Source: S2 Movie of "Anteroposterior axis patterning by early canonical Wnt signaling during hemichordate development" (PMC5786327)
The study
The authors work on embryos of the acorn worm Saccoglossus kowalevskii, a direct-developing hemichordate whose body has three main regions: proboscis (anterior), collar and trunk (posterior). They raise or lower Wnt signalling with drugs, mRNA or siRNA injection, and test what this does to the head-to-tail axis.

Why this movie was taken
It is the stage control for a companion movie of an embryo injected with mRNA for sfrp1/5, a secreted Wnt antagonist. The companion embryo is at three days of development, so this one should be about the same age. The caption does not say whether the control was uninjected or mock-injected. One whole embryo is shown in a single panel against a dark background. No fluorescent marker is described; colours appear to be those of the embryo and lighting. No clock or scale bar is visible, and frame interval and playback speed are not given. The paper does not label which end is anterior in these frames.

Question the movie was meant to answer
What do the overall shape, body proportions and any movement of a control embryo look like at this stage, for comparison with the injected embryo?

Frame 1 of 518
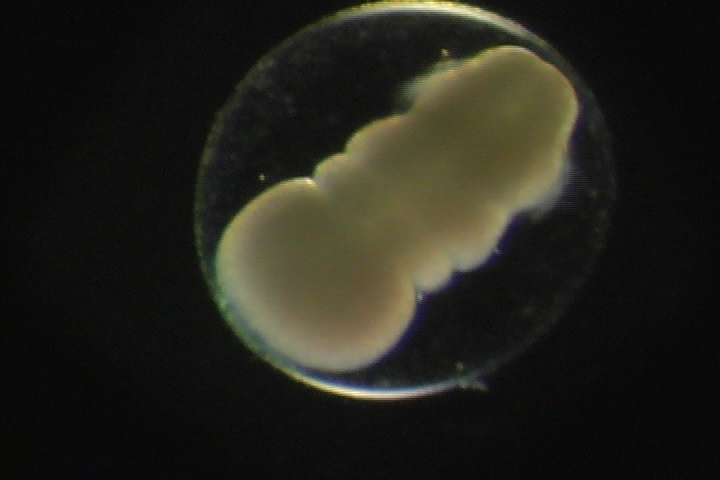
The embryo is an intact acorn worm, already divided along its head-to-tail axis and still enclosed in its clear envelope. The large rounded lobe is most likely the proboscis. A deep groove separates it from narrow, paired bulges that I read as the collar, and a second constriction leads into the long trunk. The frame does not label the ends, but the hazy fringes flanking the far end of the trunk fit the telotroch, the posterior band of long cilia known from *Saccoglossus* embryos, which supports calling that end posterior. The fringes are smeared and combed by video interlacing while the body edge stays fairly crisp, so the cilia are probably beating, though one frame cannot prove it. Yolk probably makes the tissue opaque, hiding internal layers.

In many animals, canonical Wnt signalling through β-catenin is strongest posteriorly, promoting posterior fates and restraining anterior ones, while secreted antagonists such as sfrp1/5 limit it near the head. Excess sfrp1/5 should therefore test whether regional proportions depend on Wnt level. This control provides the reference: a proboscis wider than the rest, a short collar, a trunk forming about half the body length, and a ciliated band in place. Coming frames can show whether those cilia turn the embryo.

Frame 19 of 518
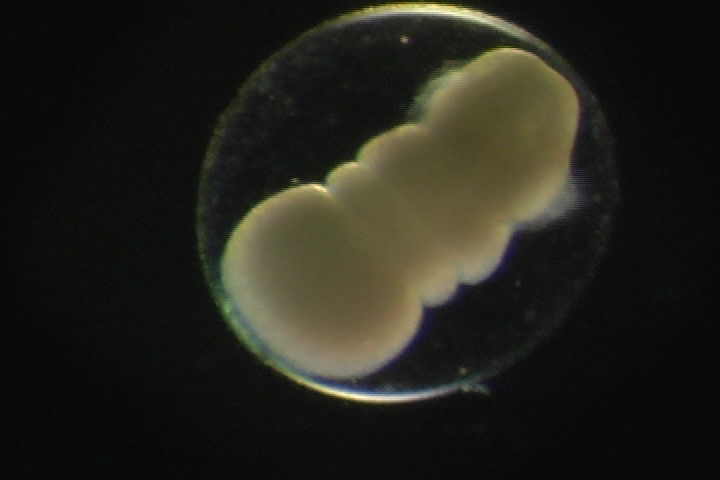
The embryo's cilia are beating: the fringe on both flanks of the posterior trunk changes outline repeatedly while the tissue edge beneath holds steady, strengthening the telotroch reading. The enclosed fluid is moving too. Beside one flank, a particle near the envelope drifts toward the head end while another nearer the proboscis drifts toward the collar. These opposing paths suggest a circulating current, tailward near the body and returning along the envelope, probably driven by the telotroch and perhaps by shorter body cilia too fine to resolve.

The embryo itself shifts only slightly within a nearly stationary envelope. Faint grooves now cross its near face, and its flank contours move unequally, which fits a slight roll about the long axis; a small muscular contraction or focus change could contribute. Those grooves refine the earlier note: the “paired bulges” are probably the edges of a continuous collar ring. The regional proportions are otherwise unchanged, so this is movement rather than growth.

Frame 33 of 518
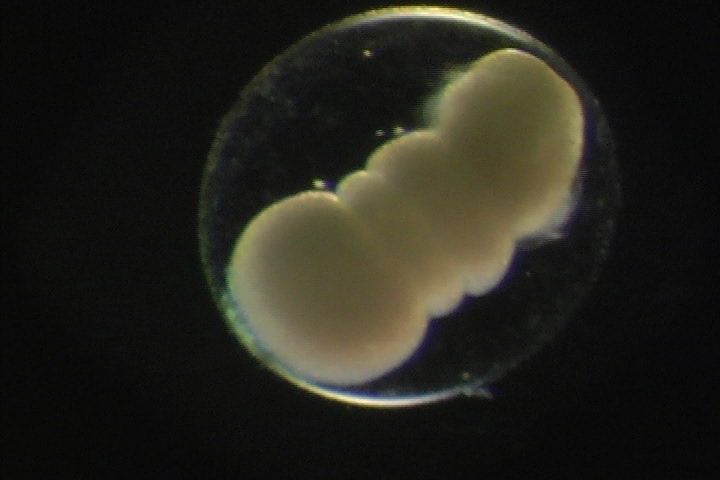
The embryo's cilia keep stirring the enclosed fluid, but the flow is more complex than the single loop I proposed earlier. A particle near the envelope is still carried headward. Beside the same flank, one particle moves from the collar along the trunk toward the tail, while another leaves the telotroch fringe and travels headward, until the two nearly meet beside the anterior trunk. Probably the telotroch and shorter body cilia set up local eddies, though the particles may also lie at different depths. The telotroch fringe keeps changing shape, as expected of beating cilia.

The body also continues to move slowly. Its middle shifts sideways more than the posterior tip does, and the collar and trunk bulges flatten on the flank it moves toward. A slow roll with a slight tilt, driven by cilia, fits best; a weak muscular bend is less likely but not excluded. The proboscis, collar and trunk keep their proportions.

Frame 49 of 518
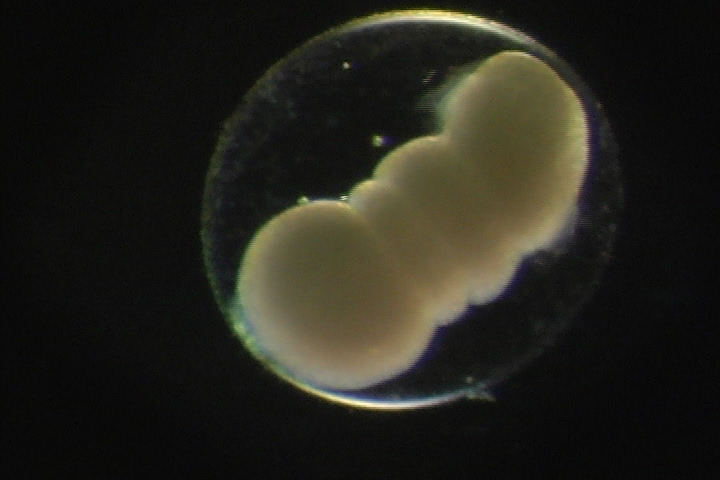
The embryo's cilia keep pumping the enclosed fluid along separate paths. The two particles that were converging beside the anterior trunk meet and pass: the smaller swings outside the larger, speeds up and reaches the telotroch fringe, while the larger drifts slowly headward. The telotroch is probably drawing fluid in and driving a faster stream nearby. Here the tailward path lies farther from the body than the headward one, so my first picture of tailward flow along the body and return flow along the envelope does not hold on this flank, unless depth misleads.

Another particle creeps headward over the proboscis, and one becomes visible in the proboscis–collar groove, so the fluid is stirred there too, perhaps by short body cilia.

The body slides a little further sideways. The collar grooves now show more clearly across the near face and the anterior trunk bulge flattens on the leading flank, supporting continued slow rolling. Without obvious shortening, muscle action remains unproven, and regional proportions are unchanged.

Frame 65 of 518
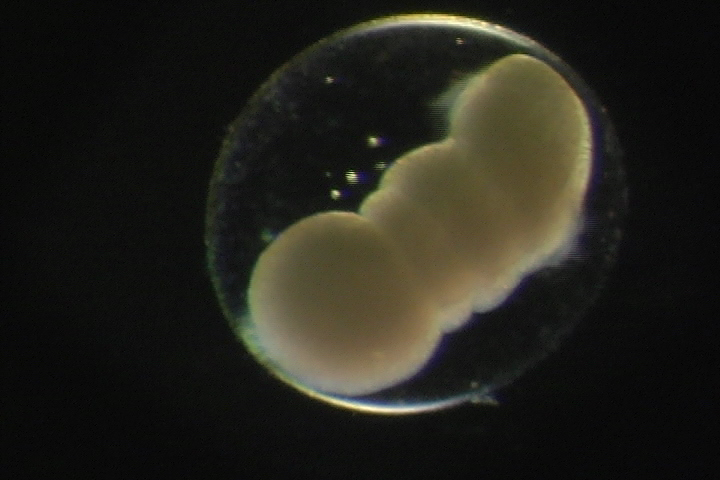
The embryo's surface cilia are probably carrying fluid tailward over the proboscis and off at the collar. The particle in the proboscis–collar groove lifts off quickly, travels outward past the collar, then slows to a near hover. The one resting on the proboscis then moves toward the groove, accelerates, and leaves along the collar by a similar route, while a third skims tailward along the anterior trunk. That sequence points to a locally fast stream close to the body with slower water beyond it. It also means the headward creep I described over the proboscis did not last. In this species the proboscis is covered by short cilia at about this age (PMC4514687), and the mouth opens in the proboscis–collar groove (PMC4081662). A beat toward that groove would fit, though the telotroch's circulation could contribute.

The telotroch fringe keeps beating. Part of the body's sideways shift is shared by the envelope, so it is not all swimming, but the collar and anterior trunk bulges flatten further on the flank the body moves toward, which still supports a slow roll. The three regions keep their basic proportions.

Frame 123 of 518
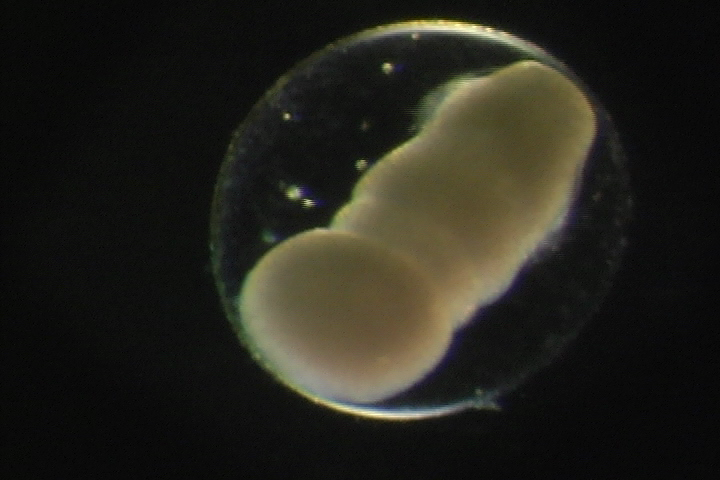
The embryo is rolling about its long axis. Faint surface marks on the collar and trunk slide across the near face, away from the flank with the free particles, which a simple bend would not produce. Meanwhile the sideways shift reverses: the collar and trunk bow further until about frame 80, then straighten as they move back toward the particle-rich flank, which now leads. The constrictions become shallower and the proboscis goes from nearly round to broader than long, as expected when a bent body turns its bend toward or away from the viewer. Growth is unlikely to explain such a coordinated change within one short recording.

The cilia also close a loop beside the collar. Particles thrown off there slow, drift headward and swing back into the proboscis–collar groove, completing a first circuit in about 50 frames. The telotroch drives its own return loop: two particles run tailward past its fringe, slow near the envelope, then turn back headward, while another creeps headward farther along. This restores my first circulation picture for the posterior trunk, which I rejected too broadly.

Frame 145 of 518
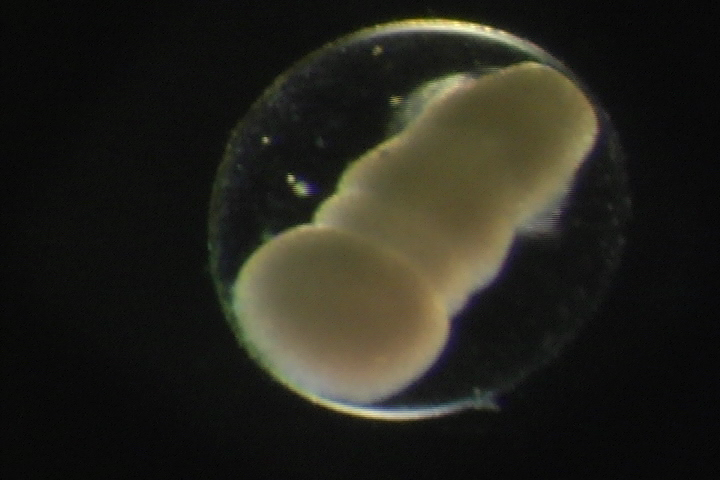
The embryo's cilia are trapping fluid in a tight eddy beside the collar. The larger particle there drifts slowly headward, swings in to the proboscis–collar groove, then sweeps quickly back out past the collar to nearly where it began, while a smaller one follows a similar path in the same sense. This explains the fast exit and outer hover seen earlier: tailward flow close to the body, probably driven by short surface cilia, with slower return outside. The telotroch closes its own loop too, as a particle leaving the envelope curves toward the fringe and speeds up.

The roll continues, with surface marks still sliding across the near face. The collar and mid-trunk keep moving toward the leading flank while the tail tip stays nearly fixed. The opposite flank, which I call trailing, now indents just ahead of the telotroch, so the trunk begins to bow toward the leading side rather than simply straightening. A bent body turning onto another face would look like this. Slow muscular bending could add to it, but cannot by itself carry the surface marks around.

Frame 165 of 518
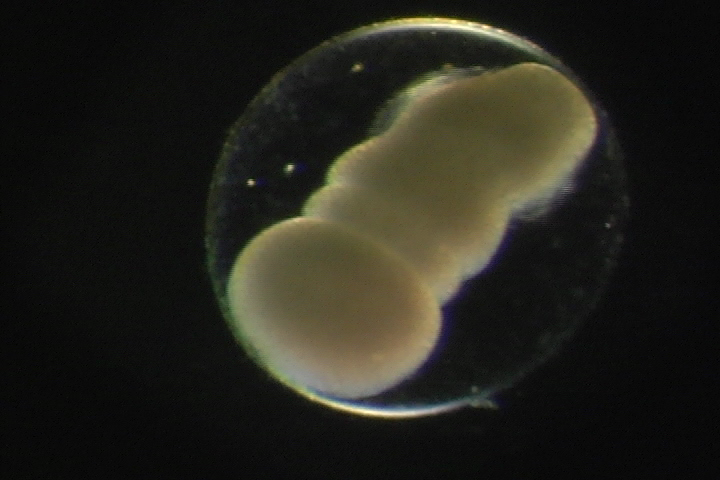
The embryo's cilia keep the eddy beside the collar turning, with its two particles on opposite legs. They pass each other, then the larger drifts headward into the proboscis–collar groove while the smaller leaves tailward past the collar, slows and swings back out. The larger disappears at the groove; it probably goes behind the body or out of focus, since I do not see it come back. The telotroch's circulation also holds: a particle at its leading edge is drawn into the fringe, a streak later appears just beyond the fringe near the tail, possibly the same particle thrown out, and two others creep headward along the envelope.

The collar and mid-trunk still shift sideways, partly with the envelope, around a nearly fixed tail tip. The notch ahead of the telotroch deepens on the trailing flank, and the collar–trunk constrictions sharpen again on both flanks, so the earlier shallowing was not lasting. A slow roll presenting a new face fits best, although local muscle contraction could also deepen the notch. The regional proportions hold.

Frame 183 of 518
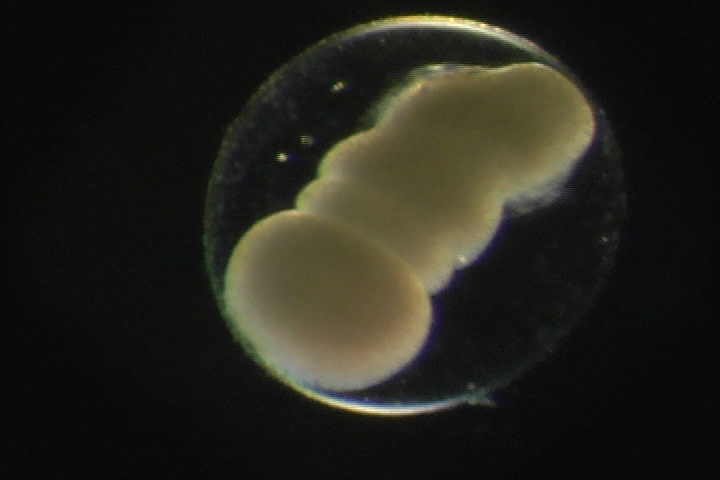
The embryo's cilia keep the eddy beside the collar running. The two particles in focus there drift slowly headward, then turn. The outer-lying one swings in toward the collar, shoots tailward to the anterior trunk and slows; the other reverses more gently and moves back out. A fainter third particle appears beside the trunk, perhaps the one lost at the groove, though the paths are too close to assign identities. On the opposite flank, a bright speck crosses the collar toward the collar–trunk notch, probably debris carried by surface cilia there too. Particles near the envelope still creep headward, completing the telotroch's return flow.

The collar and trunk keep moving toward the leading flank, by about 5% of the body width relative to the envelope, which drifts the same way much less. The trunk now dips just behind the telotroch on the leading flank, while the notch ahead of it persists on the other. This offset suggests an obliquely viewed ciliary band on a bent, rolling trunk. The regional proportions hold.

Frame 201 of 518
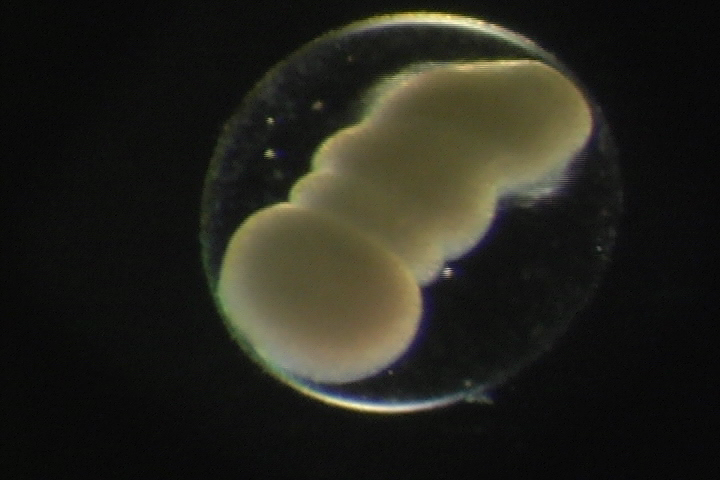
The embryo's cilia run an eddy beside the collar on the trailing flank too, roughly a mirror image of the one on the leading flank. The speck that had crossed the collar is thrown off at the collar–trunk notch, slows in open fluid a short distance out, then drifts back to the collar edge. It is therefore a free particle, not debris fixed to the surface. Similar loops on both sides suggest that collar cilia beat tailward around the body and that a slower return flow closes outside them.

On the leading flank, three particles now follow one another around the eddy. One turns in toward the collar and is swept tailward, another slows and drifts outward, and the faintest drifts headward and then begins to turn inward. A fourth still creeps headward from the telotroch.

The proboscis and collar slide further sideways than the envelope. The dip behind the telotroch has smoothed out on the leading flank, so it was a passing contour; a slow roll explains this best, though muscle relaxation is possible.

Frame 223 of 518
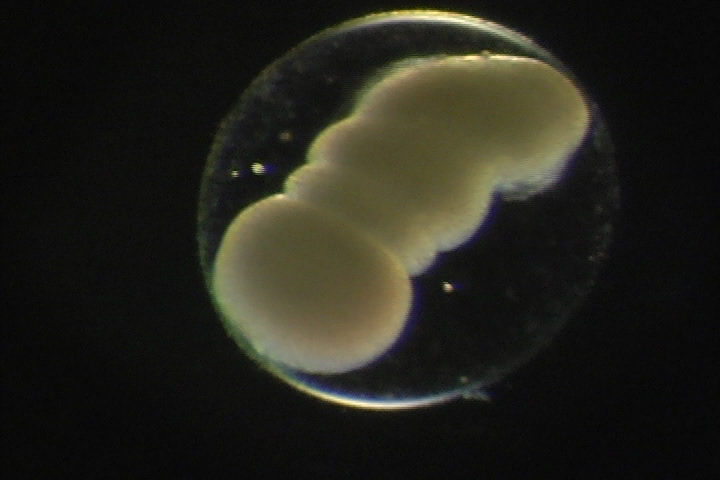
The embryo's cilia keep both collar eddies turning, and the trailing-flank one now repeats: the speck leaves the collar quickly on what looks like a second circuit, slows in open fluid, swings headward, then speeds up again as it returns toward the proboscis–collar groove. That repetition strengthens the case for a standing eddy driven by local surface cilia, since a chance path would be unlikely to recur so closely.

On the leading flank, the brighter particle turns in toward the collar, is swept briefly tailward, then appears to slip back outward. It passes close to a fainter particle at that point, so I cannot be sure it is the same one afterwards. Two others keep drifting headward, farther from the body.

The embryo keeps rolling, with faint surface marks still sliding across the near face toward the trailing flank. Its outline changes little, because a bent body seen close to its greatest bow alters its profile slowly as it turns. The proboscis, collar and trunk shift toward the leading flank by only a few per cent of the body width, while the tail tip hardly moves. The regional proportions hold.

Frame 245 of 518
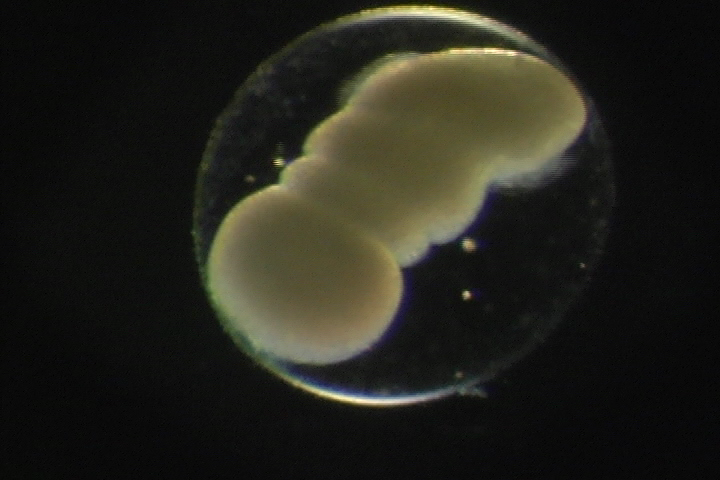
The embryo's cilia keep both collar eddies running, and the trailing-flank one now shows a third similar circuit. The speck swings in toward the collar, is thrown quickly outward, slows in open fluid, then curves back headward. A second, softer-edged particle appears over the anterior trunk, crosses its near face toward that flank, leaves the body edge and begins to turn headward too. It travels mostly around the trunk's girth, in the direction the near face is rolling but at least twice as fast as the surface marks. It is therefore probably suspended above the surface and drawn sideways into the eddy, so the flow is three-dimensional, not a flat loop on each side.

On the leading flank, the brighter particle is swept tailward past the collar and meets a fainter one. One of them drifts back out, and a bright particle is at the collar edge again by the end, though crossing paths hide which one it is.

The surface marks keep crossing the near face, so the roll continues. The proboscis moves a little further toward the leading flank within the envelope while the tail tip barely shifts, as a turning bent body would. The regional proportions are unchanged.

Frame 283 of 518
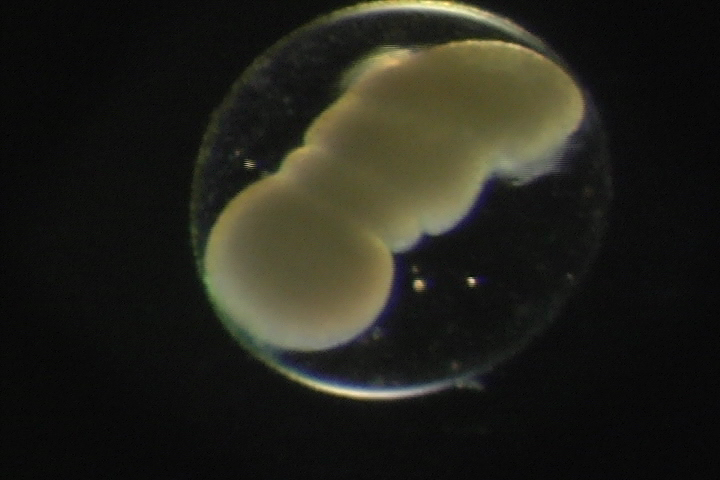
The embryo's cilia keep both collar eddies turning, and the trailing-flank eddy has now captured several particles. The small speck makes what looks like a fourth circuit: it swings in toward the proboscis–collar groove, is thrown quickly back out and tailward, then slows and curves headward. The larger, softer particle that came round from the near face now drifts headward and then in toward the groove, and a fainter one emerges near the collar–trunk notch and follows it. Different particles tracing a similar inward path argue that the loop belongs to the flow, probably driven by collar cilia, rather than to any one speck. The speck's excursions also reach farther from the body each time, so it is probably spiralling outward through the eddy.

On the leading flank, a particle carried tailward to beside the trunk drifts back headward, then begins to turn inward.

The body's bow toward the leading flank levels off: allowing for the envelope's drift, the proboscis shifts only about 1% of its width and the trunk hardly moves. Surface marks nevertheless keep sliding toward the trailing flank, so the roll goes on. The proboscis looks slightly rounder, as the changing view would explain. The regional proportions hold.

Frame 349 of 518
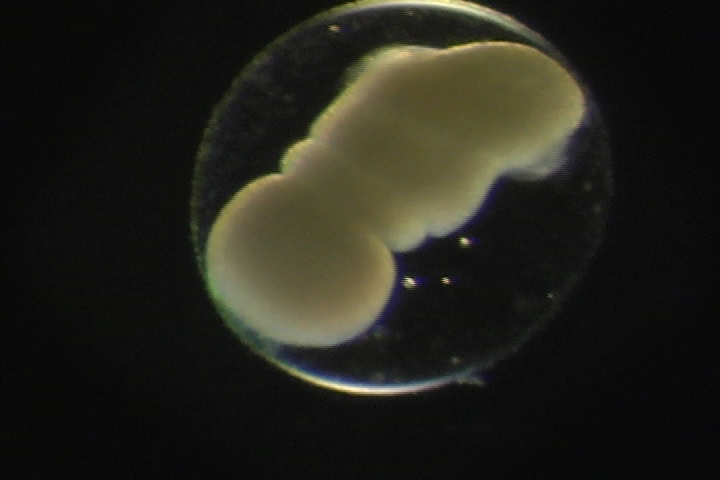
The embryo's collar cilia now pass fluid on to the telotroch's loop on the leading flank. A particle beside the collar runs tailward along the trunk and past the telotroch fringe, slows near the envelope, then turns back headward. It is probably one particle throughout, so the two circulations exchange fluid and are not sealed from each other. On the trailing flank, three particles keep circling the collar, speeding up near the groove and slowing outside, while another speck creeps tailward along the trunk to the notch ahead of the telotroch, probably carried by short trunk cilia.

The trunk's bow toward the leading flank reaches its greatest extent near frame 300 and then begins to ease, while the proboscis hardly moves within the envelope. The embryo has not stopped turning, since surface marks still slide toward the trailing flank. It is being seen most nearly side-on to its bend. New surface comes into profile: the collar rounds out on the leading flank, its groove with the proboscis deepens, and the dip behind the telotroch returns. The regional proportions hold.

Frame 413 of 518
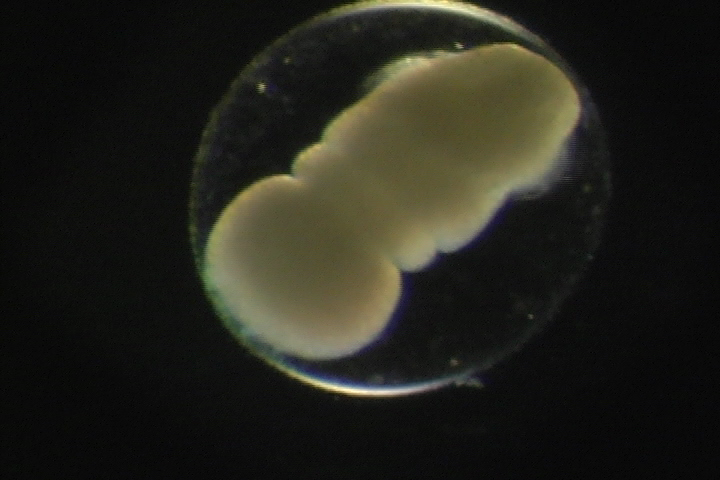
The embryo keeps rolling, and both flanks change together as new surface comes into profile. The collar bulges more roundly at the trailing edge and its notch with the trunk deepens, while the notch ahead of the telotroch opens out. On the leading flank the dip behind the telotroch fades and the trunk edge ahead of it draws in smoothly, with no sudden step that would call for a muscle twitch. The collar and trunk move back toward the trailing flank inside an almost still envelope, farther than the proboscis or tail do, so the bow toward the leading flank is easing. Surface marks keep sliding the same way as before, so the embryo is turning onward, not rocking back.

The trailing-flank eddy loses its visible particles: three bunch beside the collar, two slip into the proboscis–collar groove and the third passes behind the proboscis edge. They have probably been carried around the body or out of focus, as the three-dimensional flow would allow, rather than the cilia stopping. On the leading flank a particle drifts steadily headward along the envelope, so the telotroch's return flow persists. The regional proportions hold.

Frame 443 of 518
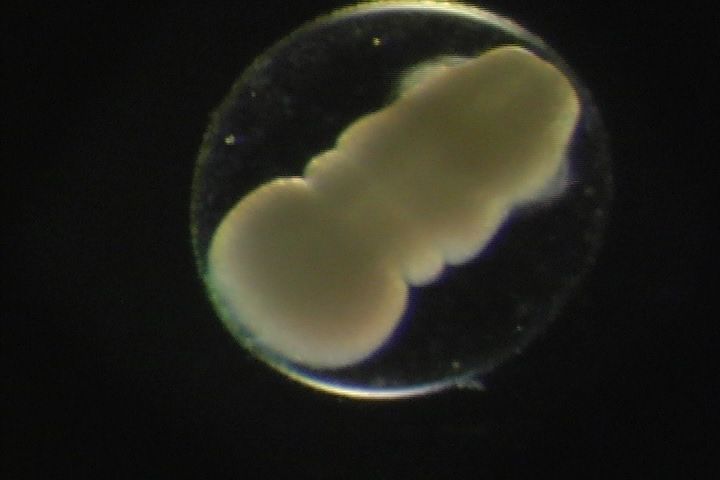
The embryo keeps rolling in the same sense, and its bow flattens until the body looks almost straight. The trunk just ahead of the telotroch moves most toward the trailing flank, the collar next and the proboscis least, while the tail tip and envelope stay almost still. A head end swinging about the tail would instead move the proboscis most. A bent body turning its bend toward or away from the viewer fits, and the surface marks still sliding across the near face support it.

The trunk also changes outline. Its leading flank begins to dip just ahead of the telotroch, whose fringe stands out more sharply, while the trailing bulges persist. Active bending by trunk muscle could contribute but is not needed. Regional proportions hold.

The telotroch's return flow shows clearly: a particle beside its leading-flank fringe moves out to the envelope, lingers, then runs headward faster, behind two others already drifting that way. Along the opposite envelope another creeps headward, so return flow exists on both flanks. No particles mark the trailing-flank collar eddy now, so whether it persists cannot be judged.

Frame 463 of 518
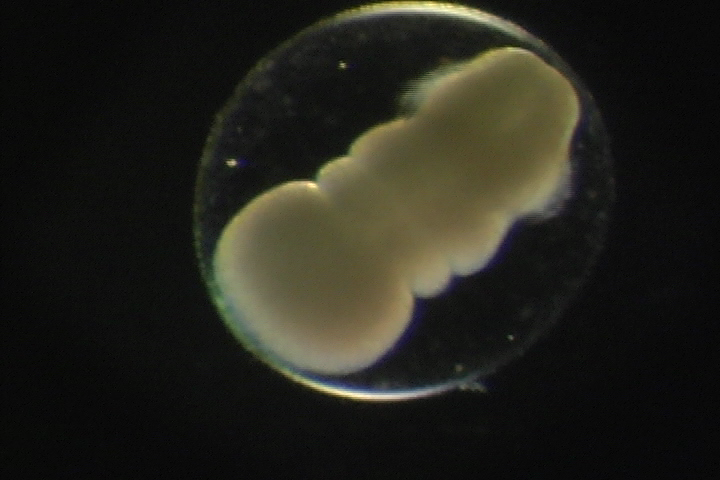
The embryo's roll carries its collar and trunk through the straight position, so the body starts to bow toward the trailing side, opposite to the bow seen earlier. The proboscis shifts less than the collar and trunk do and the tail tip stays almost fixed, so both ends act as the poles of the turn. On the leading flank the collar and anterior trunk bulge out as separate rounded lobes. The dip ahead of the telotroch deepens there, narrowing the trunk by about 5% as the leading edge moves in more than the trailing edge moves out. A notch turning into profile would look like this; a slight squeeze by circular muscle is possible but not required.

The telotroch keeps beating, its leading-flank fringe spreading farther along the body edge. Its return flow continues: three particles drift headward on that side, the one nearest the fringe fastest, while another creeps headward along the opposite envelope. The proboscis, collar and trunk keep their proportions, so the change is in posture, not regional pattern.

